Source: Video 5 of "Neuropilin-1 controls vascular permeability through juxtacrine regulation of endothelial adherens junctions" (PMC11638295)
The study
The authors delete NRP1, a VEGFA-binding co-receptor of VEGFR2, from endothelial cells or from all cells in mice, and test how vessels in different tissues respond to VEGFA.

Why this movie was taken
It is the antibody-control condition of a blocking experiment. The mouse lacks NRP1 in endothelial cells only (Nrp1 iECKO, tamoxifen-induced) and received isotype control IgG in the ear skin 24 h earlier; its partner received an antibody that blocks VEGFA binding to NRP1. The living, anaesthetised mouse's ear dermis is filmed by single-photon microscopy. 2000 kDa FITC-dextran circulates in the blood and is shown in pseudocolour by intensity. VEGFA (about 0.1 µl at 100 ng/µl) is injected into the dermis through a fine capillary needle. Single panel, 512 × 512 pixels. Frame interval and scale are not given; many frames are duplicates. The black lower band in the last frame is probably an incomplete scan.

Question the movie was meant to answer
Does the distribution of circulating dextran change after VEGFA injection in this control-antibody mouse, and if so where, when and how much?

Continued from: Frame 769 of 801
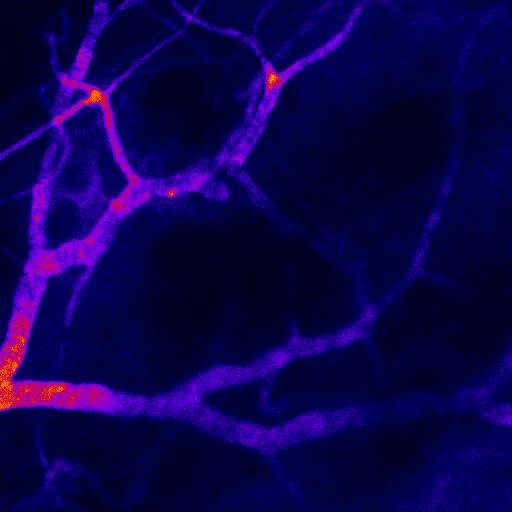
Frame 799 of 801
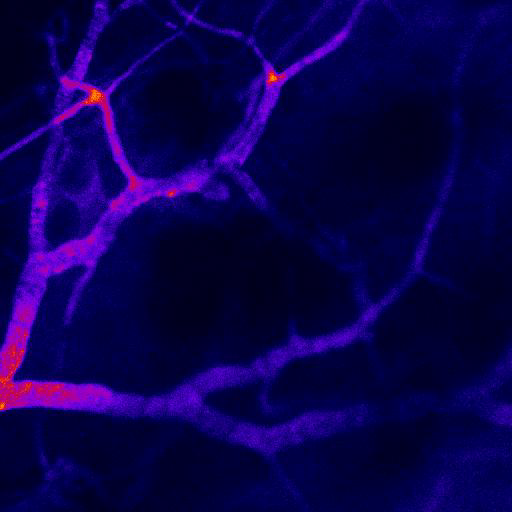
Leaked dextran still surrounds the connecting venule thinly and lies more clearly toward the trunk, with only slight further fading in this short interval. The plume's finger softens as the curved vessel beside the trunk fades and the paired lumens above the gap separate more clearly, so a small focus shift explains those details better than tracer leaving the matrix. Plasma-rich patches at the junction and in the trunk keep rearranging, consistent with continued flow, while the brightest spot stays fixed.

Across the movie, the endothelium leaked locally and transiently: haze began beside the connecting venule around frames 49 to 61, was unmistakable by 125, grew on the trunk side until about frame 317, held to roughly 425, then faded. By now the side that leaked first has lost about four fifths of its peak gain, the opposite side about half and the trunk-side plume about a third. The lower venules never formed a plume. Rise and decline fit junctions that opened and largely resealed, though bleaching and dispersal also reduce the haze. A local VEGFA response despite absent endothelial NRP1 is probable, but needle injury is not excluded. Whether NRP1 on other dermal cells shapes this leak requires comparison with the blocking-antibody partner.

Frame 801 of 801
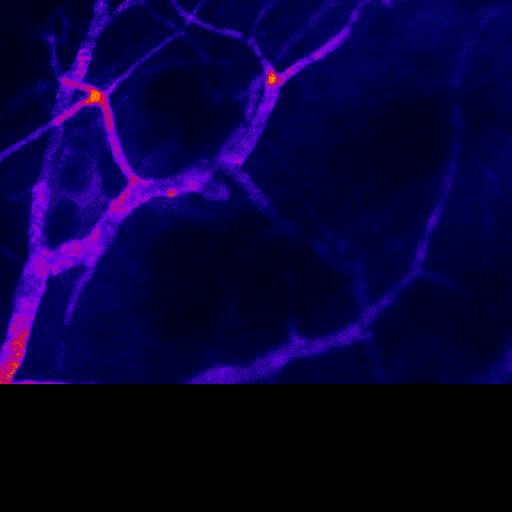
The leaking endothelium shows no new change in this last step: a thin veil of dextran still lies around the connecting venule, with the clearer plume toward the trunk, at about the same reach and brightness as one step earlier, and the brightest spot keeps its place. Inside the vessels, plasma-rich patches have rearranged again in the trunk and at the upper bend, and the paired lumens above the gap look less separate. Both fit continuing blood flow and a slight focus shift rather than a change in permeability.

The lower side branch and most of the lower venules are missing only because the scan is probably incomplete, so their loss does not mean lost perfusion, and this frame cannot show whether they leak. The part of the lower venule still recorded has no plume. The movie therefore ends with a local leak well past its peak and still incompletely cleared. Its junctions have probably largely resealed, but a slow residual leak cannot be excluded.

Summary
Endothelial junctions normally keep 2000 kDa dextran in plasma. In other work, VEGFA acting on VEGFR2 loosens them in dermal venules and neighbouring capillaries (PMC6048163). Here the endothelium lacks NRP1, but other dermal cells should retain it.

At frame 1 the vessels hold dextran and the interstitium is dark. Between frames 35 and 45 the dermis deforms and recovers, probably under the needle, which is never seen. Soft haze begins beside the connecting venule around frames 49–61. It fills the side facing the lower venules by about frame 120, then the side facing the upper capillary loop, and from about frame 120 the tissue toward the trunk, where the plume peaks at frames 317–425. The lower venules show no plume, and blood keeps flowing.

The leak then fades. From peak to end, the first side loses about four fifths of its gain in signal, the opposite side about half and the trunk-side plume about a third, while dextran signal in nearby vessels does not fall in parallel. Resealing of endothelial junctions with dispersal and clearance of dextran is the likeliest reading. Bleaching of stationary tracer may add to it, but the losses differ in size and start at different times.

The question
Partly answered. Yes, dextran distribution changes: it leaves one stretch of connecting venule and its junction, is clear by frame 125, peaks in total near frames 341–425, and by the end has lost about a third of that summed haze. The leak is moderate, local and transient. Frame 125 shows the first cloud well, frame 359 the trunk-side plume and frame 799 the faded state.

A VEGFA response without endothelial NRP1 is probable. In the same kind of preparation, VEGFA but not buffer caused leakage (PMC6048163), which argues against the needle alone. But injection is not visible, the tissue was deformed at the same place, and there is no buffer control here. Pseudocolour values are only relative, and without frame times or scale no true rate or area can be given. The study's littermate control movie shows a far broader cloud, and the blocking-antibody partner shows a weak haze near one group of vessels. Those are single fields with unmatched injection sites and display, so they cannot settle NRP1's role.

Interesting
1. Only one venular stretch leaks, although nearby venules are perfused. It may simply lie nearest the VEGFA, or its endothelium may be more responsive. The restriction is clear within this plane; its cause is not. Co-injecting a tracer of another colour, with vehicle controls and junctional VE-cadherin imaging, would separate dose, injury and vessel identity.

2. The leak moves in sequence: the first side is already fading while the trunk side is still filling. Separate junctions may open and close at different times, or VEGFA may diffuse along the venule, or dextran may creep round it. Confidence is high for the order, low for the cause. The trunk-side plume also has arms around darker patches (frames 469 and 801), perhaps channelled by collagen or cells, though small vessels could form some arms. Z-stacks with second-harmonic collagen imaging, an endothelial label and a second tracer given after the peak would test both.

3. A bright spot beside the venule keeps its place from frame 233 and is dimmer by frame 801, while capillary junctions stay bright. It could be slow plasma, tracer held at the wall, or uptake by a perivascular macrophage. Confidence is high for persistence, low for identity. Macrophage and platelet labels, plus photobleaching of the spot to measure exchange, would distinguish these.

